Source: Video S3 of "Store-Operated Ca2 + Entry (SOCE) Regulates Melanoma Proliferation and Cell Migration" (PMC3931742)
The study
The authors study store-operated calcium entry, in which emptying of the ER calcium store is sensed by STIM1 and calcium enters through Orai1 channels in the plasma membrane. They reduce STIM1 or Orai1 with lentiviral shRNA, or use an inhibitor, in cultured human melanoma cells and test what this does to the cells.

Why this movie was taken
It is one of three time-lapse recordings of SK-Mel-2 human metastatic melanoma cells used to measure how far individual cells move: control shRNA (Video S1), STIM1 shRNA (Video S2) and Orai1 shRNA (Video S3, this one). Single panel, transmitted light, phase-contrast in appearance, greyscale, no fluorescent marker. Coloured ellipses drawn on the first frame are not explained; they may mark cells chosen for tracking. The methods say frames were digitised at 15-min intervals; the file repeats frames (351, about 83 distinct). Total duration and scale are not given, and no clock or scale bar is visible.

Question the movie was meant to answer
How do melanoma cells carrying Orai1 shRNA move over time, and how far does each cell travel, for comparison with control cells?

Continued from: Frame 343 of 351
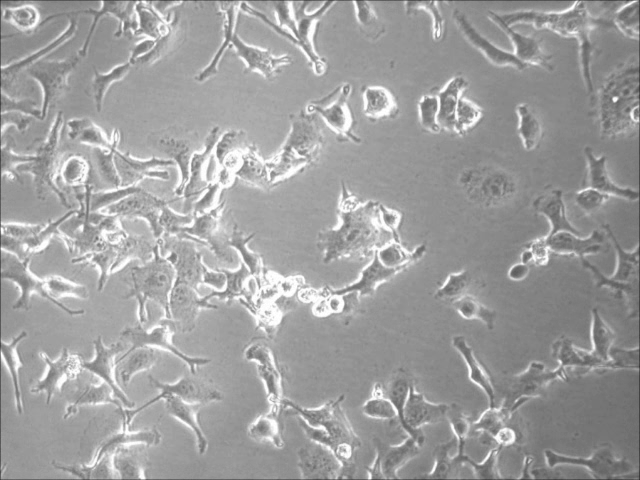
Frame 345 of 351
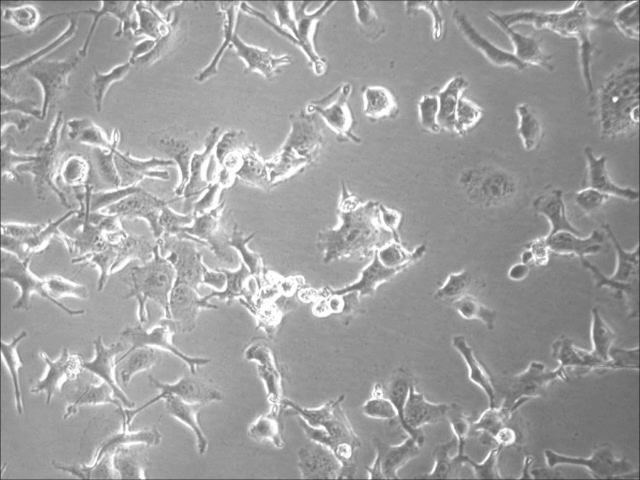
The melanoma cells show no visible change here: every process, contact and rounded cell matches the previous frame, including the polygonal cell's margin and the cluster of bright bodies below it. This is the same recorded moment shown again, since each image is held for about nine frames. It therefore says nothing about whether the cells paused, and it leaves open whether those bright bodies come from division or blebbing death.

Across the movie so far, cells carrying Orai1 shRNA still protrude, contract, release adhesions and divide. Some, such as the polygonal cell, hold their place throughout, but the two marked cells of the upper left group travelled about one and a half to two ellipse widths, roughly two to three cell bodies, before they reached the top border. Travel is thus uneven, not uniformly small. The knockdown is not visible here, the tracks end early, and only comparison with the control can show whether travel is reduced.

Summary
Melanoma cells crawl by extending an actin-driven front, gripping through integrins, contracting and releasing the rear. In other cells, calcium entry through STIM1 and Orai1 near adhesions helps them disassemble (PMC7159923). Here that route is targeted by shRNA, but knockdown is not visible. There is no clock. The file holds 39 distinct images, each shown for nine frames; if each is one 15-min step, the movie spans about 9.5 h.

Cells reshaped throughout. Arms retracted by frame 19 (about 0.5 h), and division was seen by frame 46 (about 1.25 h). By frame 118 (about 3.25 h), three marked cells lay one to one-and-a-half ellipse widths or lengths from their starts. The two in the upper left group reached the top border at about 145 to 163 (4 to 4.5 h), one and a half to nearly two ellipse widths from their starts; afterwards their marks stayed pinned to the edge and reported nothing. A long tether released by 217 (about 6 h) and another by 343 (about 9.5 h). The polygonal cell kept reworking its margin in place, while bright rounded bodies accumulated in the central cluster. Images between frames 55 and 99 are shown out of order (true order 46, 64, 73, 55, 91, 82, 100), which explains the apparent reversals; the rest runs regularly.

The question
Partly. Cells carrying Orai1 shRNA move by extending, pulling and slowly releasing, often tied to neighbours, and travel is uneven. Frames 1 and 145 show this best: two marked cells in the upper left group moved about two to three cell bodies, while the polygonal cell stayed put (1 to 345). Unmarked cells advanced up to about a cell length (217, 235). The mark at the top edge sat pinned to the border almost throughout, so its small shift does not measure its cell.

Beside the control (Video S1), this recording does not by itself show reduced travel. The two upper left marks covered about 12 to 14% of the field width in 16 to 17 steps; five control marks I could read covered 5 to 11% in 14 to 25 steps. Small patches of cell texture shifted a median 4.0 pixels per step here, against 2.7 in the control and 2.8 with STIM1 shRNA. These are one field each, with few marks, no scale and an interval that cannot be verified; patch shifts include shape change. The authors' caption states that knockdown inhibited migration, and a review lists that result for this cell line (PMC8158756); that needs their full set of tracks and is not evident from these movies alone.

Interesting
1. Long tethers persist, then release (bipolar pair, 100 to 217; strand beside the polygonal cell, 235 to 343). Each lasted about 3 h if steps are 15 min. The second was seen to be drawn out as two cells separated, and later held by its free tip. Slow adhesion turnover is one explanation, a link left from division another. Persistence is sure, the cause is not. Test: image paxillin, actin and membrane live in control, knockdown and Orai1-rescued cells.

2. Several cells round up and respread without visible daughters (118, 181, 262). This could be transient adhesion loss or failed division. Confidence is moderate: image order is regular there, but coarse steps and crowding could hide division. Test: track labelled histone and a cell-cycle reporter, with a caspase dye to separate death.

3. Some flat cells scarcely move: a granular oval cell right of the polygonal cell, and a large cell at the right edge with a persistent bright round body over or inside it (1 to 345). They may be senescent or polyploid, and the body may be a vacuole or an engulfed cell. Immobility is sure, identity speculative. Test: senescence and DNA-content staining, and confocal sections with membrane dye.

